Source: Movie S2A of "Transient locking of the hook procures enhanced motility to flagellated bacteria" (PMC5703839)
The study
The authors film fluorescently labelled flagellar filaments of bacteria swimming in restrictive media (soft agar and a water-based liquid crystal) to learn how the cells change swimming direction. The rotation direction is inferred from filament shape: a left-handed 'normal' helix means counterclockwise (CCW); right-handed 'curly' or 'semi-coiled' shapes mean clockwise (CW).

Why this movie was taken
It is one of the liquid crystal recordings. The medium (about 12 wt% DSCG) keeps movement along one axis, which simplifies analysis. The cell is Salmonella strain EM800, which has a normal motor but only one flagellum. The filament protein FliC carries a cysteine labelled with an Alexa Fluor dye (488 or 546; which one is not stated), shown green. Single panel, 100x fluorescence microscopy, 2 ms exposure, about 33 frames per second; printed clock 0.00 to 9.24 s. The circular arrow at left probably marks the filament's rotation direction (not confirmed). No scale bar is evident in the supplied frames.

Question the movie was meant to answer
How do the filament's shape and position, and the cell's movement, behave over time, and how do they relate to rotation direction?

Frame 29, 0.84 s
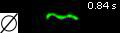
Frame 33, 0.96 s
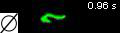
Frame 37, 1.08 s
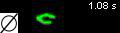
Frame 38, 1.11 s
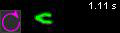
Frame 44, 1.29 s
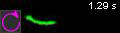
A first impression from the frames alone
Filament feeds through a moving bend at a high, unslackening speed. Seen: one end stays nearly fixed or slips slightly rearward while the other is drawn through the fold. By eye the drawn end moves roughly ten times faster than steady swimming and does not slow as the fold completes. Known: at this scale a body cannot be dragged that fast by a motor that otherwise yields only slow swimming, so the fast end is probably the free tip and the fixed end the hook. Inference: if the motor turns near its earlier 4-5 turns per second, each turn moves a large fraction of a wavelength of filament past the bend, against about 13% of a wavelength gained per turn in swimming. The filament would then follow its own track with little slip. A bend advanced by motor turns or by a repacking front would explain this better than passive relaxation, which should slow down.

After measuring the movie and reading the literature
Folding filament threads back along its own track
In two filmed flips of a one-flagellum Salmonella filament in a liquid crystal, the free end ran back through a moving hairpin at a nearly steady speed about ten times the swimming speed, and the part not yet flipped turned like a screw along its own wavy path; what drives it was not tested.

First, what could not be tested. The claim that the motor sets the speed needs a change of viscosity or motor speed, or the proximal limb's rotation during the fold. These movies offer none of these, and two facts speak against it: S3C, with a faster rotation peak (7.35 Hz), moves its edge only about 1.2 px/frame and then stalls (the edge may be the base limb), and the supplement says winding continues when the motor switches back to CCW.

What is seen is clear. When the cell switches, the filament pauses, its leading end hooks over and a hairpin runs along it until it points the other way. The far end moves at 3.00 +/- 0.07 px/frame, about ten times swimming, and is as fast in the second half as in the first (2.95, 3.15), with a dip mid-fold. The other end creeps at 0.31 and the bend moves at 1.25 px/frame. Twice the bend plus the creep is 2.8, so the tip speed is mostly the geometry of an inextensible thread passing a moving hairpin. A steady tip is found in 2 of 3 folds that could be followed (main, S2C). S2B has two fast folds too small to test.

Low slip holds in 2 of 2 testable folds. In swimming the helix gains about 13% of a wavelength per turn. In the main fold its waves drift only 0.6-0.9 px/frame in the lab while the tip moves 2.8: slip 21-32%, about 70-75% of a wavelength per turn. To slide along its own track a helix must turn, here at 3.3-4.0 Hz against 4.6 Hz before. S2C gives slip about 0.30 and 3.0 Hz against 3.4 Hz. Whether this turning is driven or just the liquid crystal guiding a pulled helix is unknown.

The reader's argument that relaxation must slow down is weak: a constant force with shrinking drag would speed up. Neither is plainly seen, so passive relaxation stays open. In main and S2C the tip travels a similar distance per former motor turn (22-23 px), which hints at gearing, but in only two cells.

The source paper already describes this fold and puts the base at the slow end. It says the distal end winds up 'without rotating', which fits near-standing waves but not the turning implied here. It gives no speed, steadiness or slip. Base-first buckling is known elsewhere (PMC6299084; Kuhn et al. not opened). What is left as new is a modest kinematic description of a reported event.

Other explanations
(1) Passive elastic/liquid-crystal relaxation, 0.35. For: winding continues through a motor reversal. Against: constant force with drag proportional to remaining limb should speed the tip several-fold as the limb shrinks ~33 to ~8 px; it changes little overall. But drag in this medium and on the bend is unknown, and the reader's premise that relaxation must slow is not general, so steady speed does not exclude it.
(2) Thrust of the CW proximal limb hauls the filament, 0.15. Against: the base end moves only 0.31 px/frame, ~10% of tip speed.
(3) Distal turning is only the passive turning of a dragged helix (compatible with the best explanation). Resistive-force estimate (41 degree angle from the supplement, assumed Newtonian drag ratio 0.65): ~0.23 turn per wavelength against ~0.7 measured. Liquid-crystal anisotropy could close the gap without motor torque.
(4) Shape front with no material transfer: rejected, one limb shortens as the other grows and the tip itself moves.
(5) Base at the fast end: no body-like spot seen there by eye, and Fig. 3 marks the slow end; the body itself is not visible in this movie.
(6) Aliasing at 33 fps: phase steps are smooth at ~0.1-0.15 turn/frame; unlikely, not fully excluded.

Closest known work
Nearest opened: PMC5703839, the source itself: same event and sequence, and already says the distal end winds up behind the bend. Left as new: tip and bend speeds, near-constancy, ~70% of a wavelength per turn, and that sliding implies the distal limb turns. Next: PMC6299084 (opened at search passages): Shewanella filament wrapping on CW rotation, starting as an instability of the proximal segment, with simulations; same base-first buckling, but wraps round the body and no track-following measurement in the passages read. Not opened: Kuhn et al. 2017, cited by the source for base-to-tip polymorphic change with a ~90 degree bend, not found by search. Abstract only: PMC6158295, PMC12820085, PMC7326100.

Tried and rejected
Fits of tip position (linear, quadratic, exponential, square-root) leave residuals of 14.4-15.7 and do not choose a law beyond 'nearly constant'. Crest-by-crest parabola tracking gave -0.5 to -0.7 px/frame but loses the trough after f35. S2C left edge masked by the clock, so the apex was not measured. S2B rotation peaks (10-14 Hz) multiple and near the frame-rate limit, so unused; its edges move unevenly. S3C right edge after ~f129 may be the base limb. S7A not trackable. S3A seen only as a kymograph.

